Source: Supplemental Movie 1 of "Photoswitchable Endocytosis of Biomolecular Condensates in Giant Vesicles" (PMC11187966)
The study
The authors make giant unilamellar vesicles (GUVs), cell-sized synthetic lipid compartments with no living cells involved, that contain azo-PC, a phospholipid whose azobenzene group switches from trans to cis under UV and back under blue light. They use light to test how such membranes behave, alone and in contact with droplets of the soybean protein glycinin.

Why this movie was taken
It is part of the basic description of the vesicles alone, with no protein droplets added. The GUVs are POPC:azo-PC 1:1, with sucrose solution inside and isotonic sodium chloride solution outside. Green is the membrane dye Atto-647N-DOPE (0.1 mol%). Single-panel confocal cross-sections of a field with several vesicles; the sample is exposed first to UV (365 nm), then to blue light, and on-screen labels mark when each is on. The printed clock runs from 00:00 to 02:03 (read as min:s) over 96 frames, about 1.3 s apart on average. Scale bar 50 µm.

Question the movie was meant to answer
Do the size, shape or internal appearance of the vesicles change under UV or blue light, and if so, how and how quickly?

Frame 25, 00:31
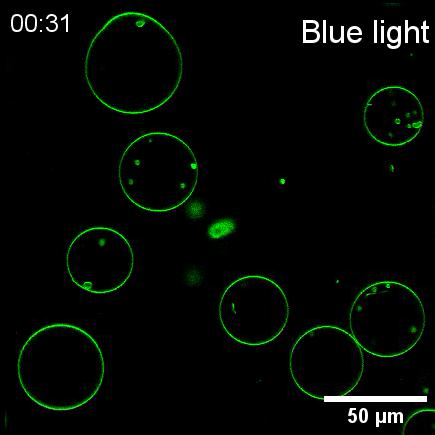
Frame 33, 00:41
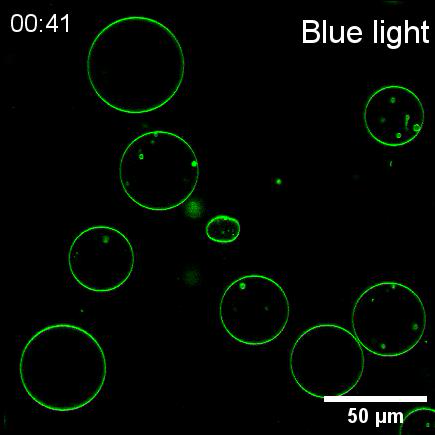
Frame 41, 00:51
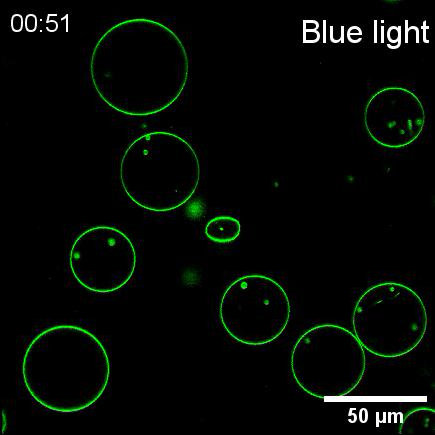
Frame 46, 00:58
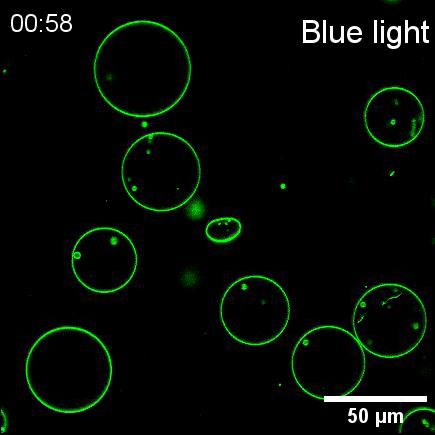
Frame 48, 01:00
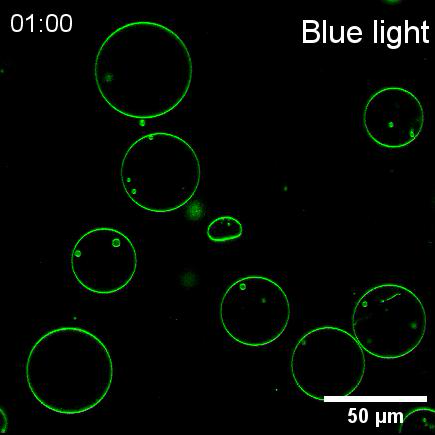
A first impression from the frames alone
Sudden, lasting narrowing of single vesicles shortly after blue light begins. Seen: each of these four sections loses about 0.7 to 1 µm of diameter within one frame, stays circular and does not recover, while its neighbours do not change in that frame. The steps come one to several seconds after blue onset. Known: sucrose and salt cross an intact bilayer slowly, so volume should be nearly fixed, and tense vesicles can open brief pores. Inference: the contracting wall exceeds the tension it can bear, a pore opens, and lumen escapes. If the planes are near the equator, this is roughly 6 to 8% of the volume. A single-vesicle vertical jump is not excluded. If the pore reading holds, the light cycle is a release mechanism and not a purely reversible shape change.

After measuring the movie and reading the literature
Light-switched vesicles sometimes shrink in one abrupt step
After blue light makes the stretchy, light-sensitive wall of these artificial vesicles contract, four of eight measured cross-sections narrow by about 2% in one roughly 1.3 s frame and stay narrow; a brief tear that lets contents out is the likeliest cause but was not tested, and one other vesicle abruptly widens instead.

These vesicles have a wall that gains area in UV and loses it in blue, while sugar and salt on either side should hold the enclosed volume nearly constant. A wall that contracts below what its volume needs must stretch, and then tear. Does the movie show that? It cannot show it directly: there is no lumen dye, no z-stack and no frame fast enough to catch a gap.

The steps themselves are real. I fitted circles to eight vesicles in every frame. On blue plateaus the diameter changes by 0.1 px SD between frames, never above 0.3 px. Against that, 4 of 8 vesicles, in 4 of 16 vesicle-by-blue-onset events, narrow by 1.2-1.8 px (0.6-0.9 µm, about 2%) in one frame and do not recover before the next UV or the end. The central vesicle is the cleanest: flat, one drop, flat, every other vesicle steady. The frame-83 case runs straight on from ordinary contraction. A fifth vesicle, missed by the first reader, widens by 0.9 µm just as abruptly.

For loss of contents: all four end smaller than before any light, which a tense sphere of fixed volume cannot do, and the central one had held 67.7 px in three separate periods. The drop is 4-5% of area, near the usual failure strain of bilayers. The wall profile and enclosed bud and rod of the central vesicle stay in focus.

Against: the upward step. A vesicle without a clear step also ends smaller than it began. Steps occur in 4 of 10 onsets with internal membrane and 0 of 6 without, which is not significant (p=0.23). In 3 of 4 downward steps the vesicle shifts sideways by more than its usual jitter, and in 2 of 4 the internal pattern changes abnormally, which fits a vertical movement as well as recoil or flow. UV response depends on vesicle size, so a section is a poor volume gauge, and a tiny area change can alter it at constant volume. Three tracked droplet movies show no step.

I favour a brief pore at 55%, shape change at 22% and vertical movement at 17%. The volume loss is conditional on equatorial sections.

In the passages and figures examined, including the pure-lipid control, the paper does not report the steps. A related study infers no leakage, but transient pores on cis-to-trans switching are already described for pure photolipid membranes. If right, this is a new instance of known physics; only the stepwise single-vesicle record is added.

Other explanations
1. Constant-volume shape change (floor-resting vesicle rounding up or flattening), about 22%. FOR: my small-deformation estimate is that about 0.1% excess area alters the equator by 2.5%; UV response depends on size (radius 22.7 µm +15%, 20.3 µm +11%, 14.1 µm -2%), so section diameter is not a clean volume gauge; it allows the upward step. AGAINST: the central vesicle would need identical flattening in three separate periods to within 0.1 px.
2. Single-vesicle vertical movement, about 17%. FOR: small sideways shifts in 3 of 4 downward steps and changed inclusions in 2 of 4; a third inclusion appears in the central vesicle about its step; the upward step. If the plane is well off the equator, about 1 µm suffices. AGAINST: from the equator the central vesicle must move 3.6 µm, yet bud, rod and wall haze are unchanged. My haze test was not calibrated on a known 1 µm shift. The call-39 nulls come from quiet plateaus, so early-blue steps are partly confounded by ongoing contraction.
3. Stage or focus shift, under 3%: other vesicles steady.
4. Bud loss, about 2%: a bud vanishes at frame 26 but is about 0.2% of volume.
5. Fit, compression or saturation artefact, under 1%.

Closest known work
NEAREST OPENED: PMC9536078 states that transient pore formation during cis-to-trans switching was observed in pure photolipid membranes, citing Pritzl et al. Langmuir 2020 (not opened). Same light direction and proposed mechanism. What is left as new: only the one-frame, lasting size steps of individual 1:1 azo-PC/POPC vesicles, plus one upward step.
PMC10625111 (opened): same group, azo-PC GUVs; sugar contrast preserved over cycles and no leakage inferred. This goes against the pore reading, though brief venting need not remove contrast (inference).
PMC9780837 (opened): UV-driven permeability and bursting with another azo amphiphile; opposite light direction.
PMC6096984 (opened): water-soluble F-azo; constant volume reported.
PMC10859933 (opened): osmotic cycles; detached buds, then stepwise lysis by cascades of transient pores described; not light-driven.
PMC8323123 (abstract only): pores by light-induced oxidation.
PMC1302742 (Karatekin 2003): not available.

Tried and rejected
Frame-wide drift, focus or stage jump: rejected, others steady.
Wall brightness as area test: uninformative, a control rose equally.
Contour modes as tension test: no difference above noise.
Wall haze as vertical-jump test: no change, sensitivity not calibrated.
Interior pattern and centre shift as vertical-jump tests: mixed, partly against the pore reading.
Inclusions predict steps: not significant.
Vanishing bud as missing volume: too small.
Same step in S2-S4: not found.

